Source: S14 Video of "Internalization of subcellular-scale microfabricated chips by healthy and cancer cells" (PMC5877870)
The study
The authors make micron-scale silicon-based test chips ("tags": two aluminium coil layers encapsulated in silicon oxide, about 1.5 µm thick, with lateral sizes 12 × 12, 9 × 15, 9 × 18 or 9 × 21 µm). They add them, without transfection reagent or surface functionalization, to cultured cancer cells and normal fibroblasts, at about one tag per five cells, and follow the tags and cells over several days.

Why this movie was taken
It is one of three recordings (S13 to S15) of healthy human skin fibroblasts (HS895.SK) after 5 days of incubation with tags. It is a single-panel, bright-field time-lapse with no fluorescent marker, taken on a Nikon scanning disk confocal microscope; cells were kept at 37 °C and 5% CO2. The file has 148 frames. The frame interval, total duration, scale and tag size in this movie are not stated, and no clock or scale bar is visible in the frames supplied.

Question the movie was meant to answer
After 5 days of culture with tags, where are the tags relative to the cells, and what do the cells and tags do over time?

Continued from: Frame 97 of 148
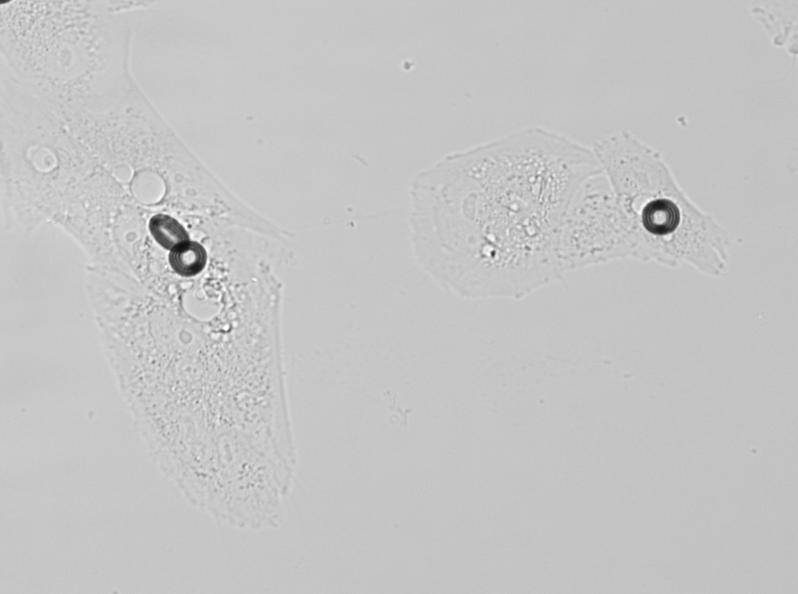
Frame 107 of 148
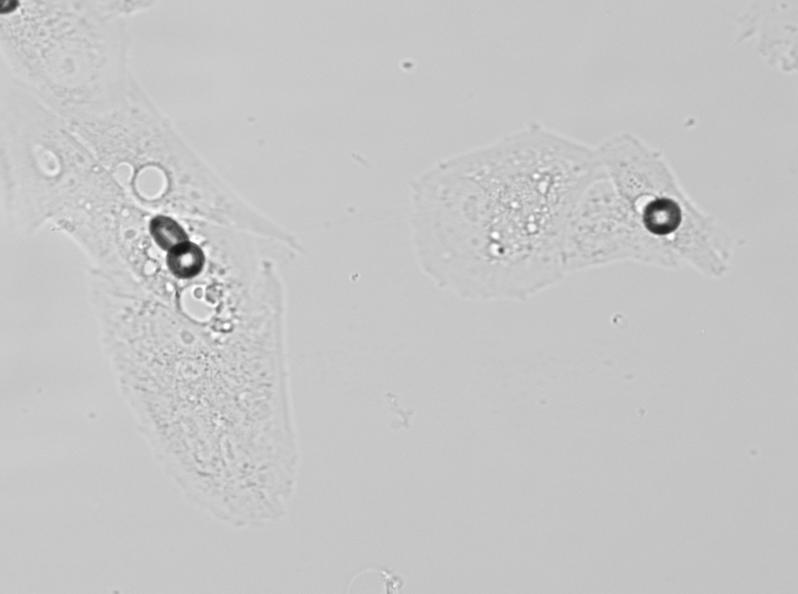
The neighbouring fibroblast at the upper left edge is probably carrying its tag along as it shifts. This fourth tag, barely in view at the start of the interval, comes farther in from about frame 102, and the nucleus-like oval in the adjoining cytoplasm moves a similar short distance the same way, while the isolated tag and the pair barely move. Shared motion fits a tag coupled to the cell, but firm surface attachment would look the same and much of that cell is out of view.

In the vacuole-rich cell, the small ringed body and granular mass become clearer within the large vacuole's outline. This strengthens enclosure, as in a swollen endolysosome, although vesicles overlying it could project similarly. The round vesicles emerging beside the paired tags probably reflect changed focus rather than new uptake.

In the right-hand group, a small clear body is growing at the isolated tag's rim, on the side away from its vesicle-like neighbour. It stays visible through focus changes, so the cell is probably enlarging a small vacuole pressed against the tag.

The lamella at the upper right edge advances further and broadens, supporting active protrusion. The retained margins elsewhere give no sign of acute injury.

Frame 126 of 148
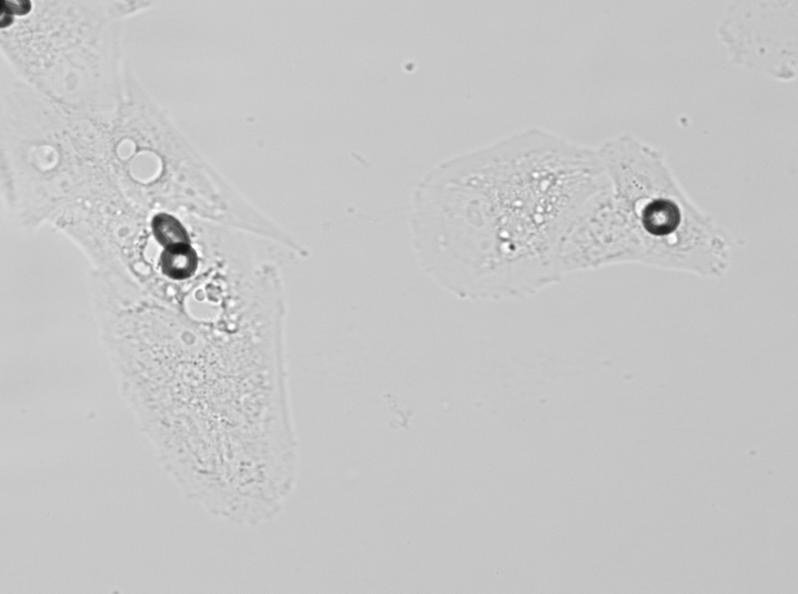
The upper fibroblast pulls its two vacuoles hard toward the tag pair and then lets them recoil. By frame 113 the larger one is drawn to the tags and tapers along a fine line, probably a cell border. Between frames 115 and 116 it jumps away by nearly half its diameter, with its tail now pointing at the elongated tag. By frame 120 it lies about two-thirds of a diameter beyond its starting place, smooth again, with its smaller neighbour distinct; it then drifts slightly back. A slow pull, an abrupt release and an overshoot suggest that a tensed cortical or membrane attachment gave way. Squeezing of a pocket between cells could also do this.

The tags do not follow the recoil, so they are not rigidly linked to the upper vacuoles, but the round tag swings around its partner and the pair's axis turns by about 15°. A clear space widens against the pair from about frame 113, perhaps an adjoining vacuole or fluid around an enclosed tag.

At the upper left edge, the fourth tag moves farther in with a previously hidden companion, probably another tag, while that cell's nucleus-like oval shifts inward too. This strengthens coupling to a moving cell. The clear body at the isolated tag keeps growing, and the upper-right lamella keeps advancing. A loose, granular, cell-sized body drifts past the lower fibroblast's far end at frames 108–110 without sticking.

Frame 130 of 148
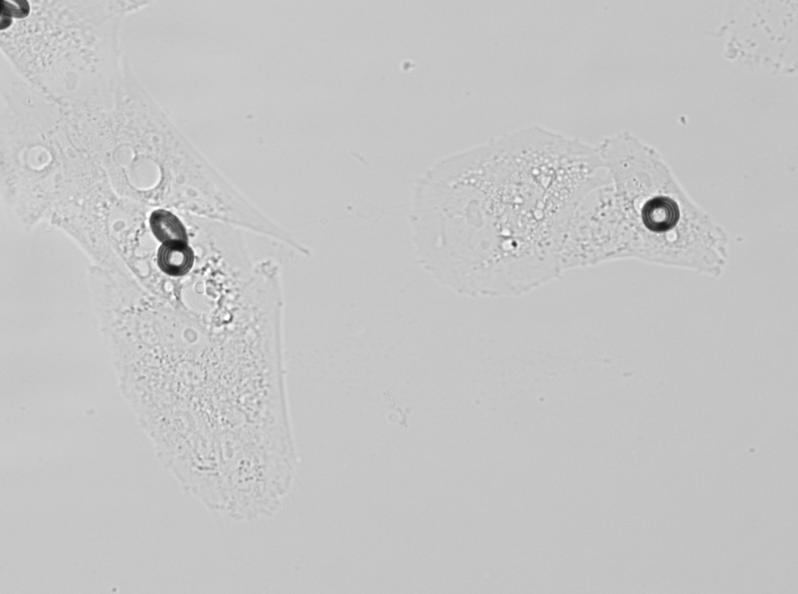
The upper fibroblast is again moving its two fluid-filled vacuoles toward the tag pair. They shift together over successive frames, by about half the larger one's radius, while the pair and isolated tag barely move relative to each other. Both vacuoles stay round, unlike the earlier teardrop, so slow cytoplasmic or cortical flow fits better than a sharp pull.

A lower or higher focal plane sharpens the coil rings and cell borders while fading the vacuole rims, so that fading does not mean fluid loss. One border now runs close past the far end of the elongated tag, and another separates the pair's surroundings from the lower cell. The pair therefore probably lies within the middle fibroblast, beside its own nucleus, which partly resolves the uncertainty in frame 97, though overlapping lamellae could mislead.

The large vacuole keeps its ringed body, and the clear space beside the rounder tag persists. The upper-right lamella no longer clearly advances. The tags remain retained, with uptake still unproven.

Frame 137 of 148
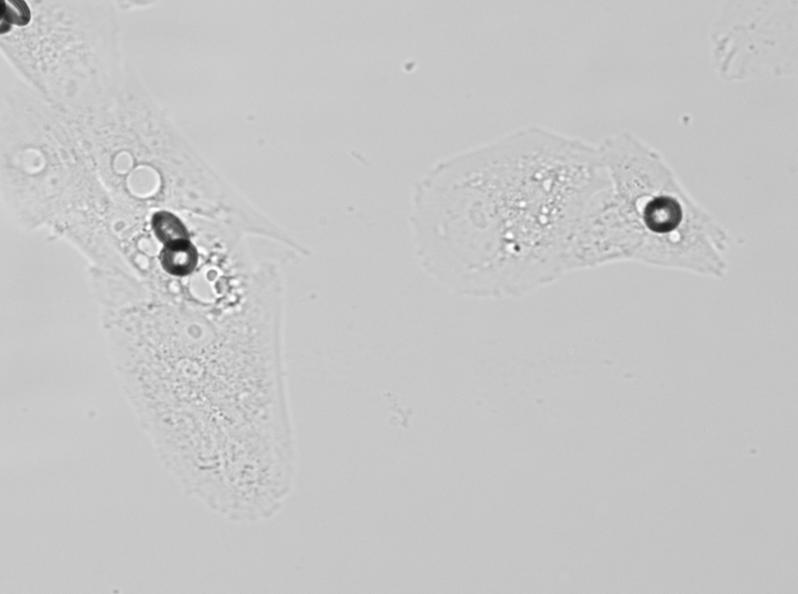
The middle fibroblast is probably gathering its large vacuole and the surrounding granules into a tighter cluster against the tag pair. The vacuole's lower rim draws up step by step and its outline becomes smaller and rounder, while the granular mass follows. The nearby nucleolus moves less, and the pair only slightly. Cytoplasmic flow with some fluid loss would fit, though a new focal plane brightens the rims and may exaggerate the shrinkage. The ringed body stays with the vacuole, consistent with enclosure.

The two upper vacuoles continue toward the pair, mostly by about frame 132, then stall and stay round.

In the right-hand group, the clear body at the isolated tag's rim continues to enlarge slightly and stands out as a round profile. It keeps its place through focus changes, so it is probably a small vacuole pressed to the tag rather than a focal effect, though uptake of the tag remains unproven.

The upper-right lamella appears to extend a little again, so the halt noted in frame 130 was probably brief.

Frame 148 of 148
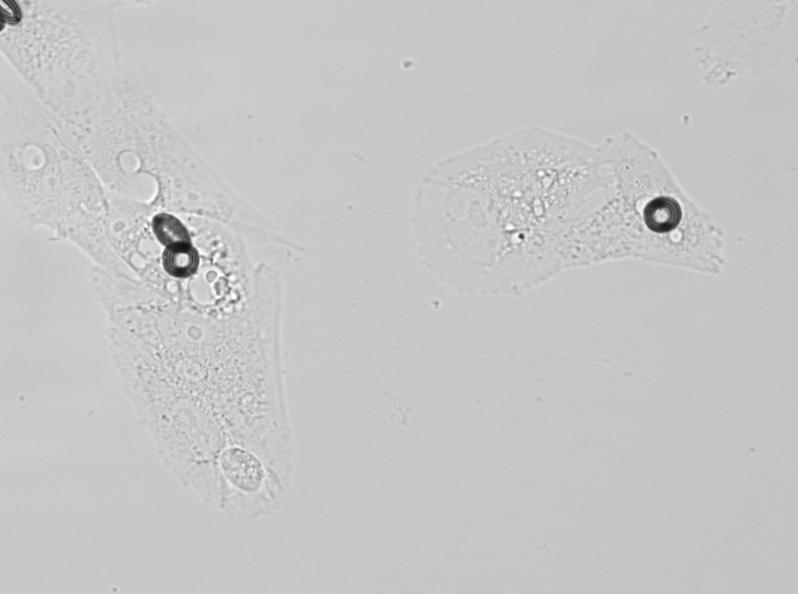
The lower fibroblast abruptly acquires a granular, sharply bounded oval body at its far end. It is absent through frame 142 and full-sized at 143, larger than a tag, with a drawn-out tip; by 148 it is more compact, with fine lines running to the nearby margin. No granules bunch up beforehand, and the margin there keeps its shape as the body appears. This favours a floating cell or fragment that landed and stuck, and a loose body of similar size drifted past the same end at frames 108–110. Rapid local contraction into a bulge is still possible. The rest of that cell stays spread.

The upper vacuoles crowd together as the larger edges toward the tag pair. The large vacuole by the pair keeps its ringed body. The upper-right lamella clearly advances.

The fourth tag and its companion slip partly back out of view while the adjoining nucleus-like oval hardly moves, weakening the shared motion inferred in frames 107 and 126. The clear body beside the isolated tag persists as a distinct round profile.

The pair and isolated tag thus stay with viable-looking, still-remodelling cells to the end of the movie. This fits internalisation, but bright-field alone does not prove it.

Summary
Fibroblasts spread by balancing actomyosin tension against adhesions, while their cortex and cytoskeleton move membrane compartments inside that frame. Here the cells stayed spread and viable-looking throughout, and most margins barely moved; the lower fibroblast's far corner only blunted (about frames 84–100). The tag pair first bordered a clear oval, whose lower rim became lobed and angular (frames 4–15). The oval collapsed between frames 20 and 22, probably a vacuole or membrane pocket discharging, although closure of a cell-free gap remains possible. Rounded vacuoles were distinct beside and above the pair by frames 38–51. They later shifted, and the large one appeared to hold a ringed body. The pair crept with its surroundings, mainly in frames 28–63, by a little over half a tag diameter, and it kept pivoting: its axis turned by about 65° between frames 15 and 130, then steadied. The upper vacuoles were drawn to the pair by frame 113 and recoiled abruptly at 115–116. The isolated tag hardly moved, but a small clear body grew at its rim from about frame 92. A neighbouring lamella advanced from about frame 97, and a granular oval body appeared at the lower fibroblast's far end at frame 143. Frame interval is unknown, so no rates can be given.

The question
The movie answers this partly. The pair and the isolated tag lie within cell outlines in every frame examined, and no tag was seen to be expelled. The pair moves and turns relative to the isolated tag and to fixed specks on the substrate, so it is coupled to its cell, probably the middle fibroblast. The fourth tag and its companion moved with their cell (107–126), less clearly so by frame 148. The cells keep remodelling and show no clear death or division. Internalisation is likely, but bright-field cannot exclude firm surface attachment: in companion movie S13, also after 5 days, one tag that overlies a fibroblast early on ends up free beside it. The dark bodies are almost certainly tags, because known tags in companion movies S11 and S12 show the same round or elongated outlines with nested rings. In other work, non-phagocytic HeLa cells also took up micron-scale chips and stayed viable (PMC8446022).

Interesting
1. The fibroblasts holding or adjoining the pair contain large, changing vacuoles (frames 38–148), and a small one grows against the isolated tag. Companion movie S15 likewise shows clear pockets lying against tags throughout. These could be macropinosomes or swollen endolysosomes, perhaps a response to indigestible cargo. I am fairly sure of the vacuoles, but not of a link to tags: fibroblasts also make large macropinosomes without them (PMC514490). Test with fluorescent dextran and LAMP1, comparing tag-bearing and tag-free cells.

2. The two tags stay in contact while they pivot as a unit and vacuoles slide past or recoil from them. They could share one compartment or be held by cytoskeleton. Contact and rotation are clear; their cause is a guess. Test with a membrane dye, actin imaging and correlative electron microscopy.

3. The granular oval body is absent at frame 142 and complete at 143. A landed cell or fragment is likelier than a local contraction, because nothing gathers there first and a loose body of similar size drifts past at frames 108–110. Its appearance is certain, its origin is not. Test with faster z-stacks and a label for the resident cells.

